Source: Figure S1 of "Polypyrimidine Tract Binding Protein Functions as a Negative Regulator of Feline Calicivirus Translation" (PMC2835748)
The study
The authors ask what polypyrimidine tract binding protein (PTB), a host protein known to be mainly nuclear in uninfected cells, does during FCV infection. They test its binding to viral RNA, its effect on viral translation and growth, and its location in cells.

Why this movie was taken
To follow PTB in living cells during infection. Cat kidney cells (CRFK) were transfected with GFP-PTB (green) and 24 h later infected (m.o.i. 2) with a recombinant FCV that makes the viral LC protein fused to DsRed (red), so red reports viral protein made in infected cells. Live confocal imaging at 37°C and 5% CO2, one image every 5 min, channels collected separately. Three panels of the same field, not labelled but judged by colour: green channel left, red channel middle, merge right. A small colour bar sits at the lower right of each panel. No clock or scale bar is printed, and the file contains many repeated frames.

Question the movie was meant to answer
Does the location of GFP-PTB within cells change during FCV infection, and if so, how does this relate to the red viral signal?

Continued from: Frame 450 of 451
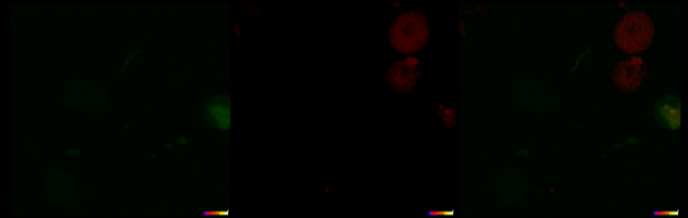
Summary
PTB normally shuttles but stays mainly nuclear because import outpaces export, while FCV translates in the cytoplasm. The file holds about 182 distinct images, so at one every 5 minutes each frame is about 2 minutes and the movie lasts about 15 hours; time since infection is not shown.

At frame 1 the main cell confined GFP-PTB to its nucleus, excluding probable nucleoli. By frame 92 (about 3 h) it had contracted and its nucleus had shrunk and deformed, without detectable LC-DsRed. LC-DsRed appeared there by about frame 112 (3.7 h), first as a ring around the nucleus. It filled in over the nucleus by 147 and was about twice as bright there as beside it by 215, while PTB stayed nuclear. Blebbing began by frame 217 (7 h) and the nucleus seemed to fragment by 225, yet the cell re-spread and its nuclear pieces gathered by 247–257, when PTB formed a dense cap beside a PTB-poor crescent and cytoplasmic PTB was clear. Between 257 and 315 the nuclear boundary blurred and PTB spread through the cytoplasm. The body dipped out of focus and back (315–342), rounded by 352 and left the plane by 357 (12 h), probably by detaching on a tether. At frame 450 rounded infected cells remained; two weak expressers without LC-DsRed kept faint nuclei.

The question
The movie answers partly. GFP-PTB does change location: it is nuclear in frames 1–215, appreciably cytoplasmic by 235–257 and strong throughout the cell by about 300. The change follows detectable LC-DsRed by roughly 4–6 hours, so visible viral protein is not sufficient for immediate relocation. It accompanies nuclear remodelling and cytopathic change.

This movie cannot separate regulated export, blocked import and leakage. The companion movie weighs against a simple breach: GFP-PTB spreads through the cytoplasm of two cells over roughly 2–3 hours while nuclear-targeted DsRed stays confined, leaking only later. That marker could be held back by its size or binding, so a partial leak is not excluded. PTB moves to the cytoplasm in Japanese encephalitis virus infection [PMC4278868] and in apoptosis [PMC3857619], so a viral or a death-linked cause could each fit. Only one cell is followed throughout; the edge cell's apparent early change is probably its nucleus leaving view. Nuclear GFP-PTB saturates the display from about frame 100, hiding small losses; thickness and focus also limit comparisons, there is no mock-infected control, and weak LC-DsRed-negative expressers are imperfect substitutes.

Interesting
First, PTB-filled nuclear pieces apparently rejoin and segregate into a cap and crescent (frames 225–257). This could be chromatin condensation within one remodelled nucleus rather than irreversible fragmentation; a companion-movie cell similarly keeps a nucleus split into dense and dilute halves. Confidence is moderate for the rearrangement, low for its cause. Three-dimensional imaging with histone and lamin markers, with or without caspase inhibitors, would test it.

Second, the infected cell blebs and then re-spreads (217–247). Early cytopathic contraction may be reversible while adhesions and cortex still work; stressed neuronal cells can recover from blebbing and nuclear condensation once the stress is removed [PMC10329692]. Confidence is high for the shape recovery, moderate for the interpretation. A live caspase reporter plus membrane-integrity dye and myosin inhibition could separate contractility from commitment to death.

Third, the main nucleus becomes lobed before LC-DsRed is detectable (87–92). Early viral effects, hidden by slow DsRed maturation, could weaken the lamina or alter tension, but ordinary motility is equally possible. Confidence in infection as the cause is low. Mock-infected GFP-PTB cells, a faster-maturing reporter and LC expressed alone would test it.

Fourth, LC-DsRed shifts from excluded to concentrated over the nucleus (112–215) before bulk PTB leaves it. The nuclear barrier may change early in the inward direction, or DsRed cut from LC may enter; LC itself is reported as cytoplasmic and peripheral in infected cells [PMC12455940]. Confidence is high for the changing pattern, low for its cause. Optical sections, antibody to LC and an unfused DsRed virus would test it.

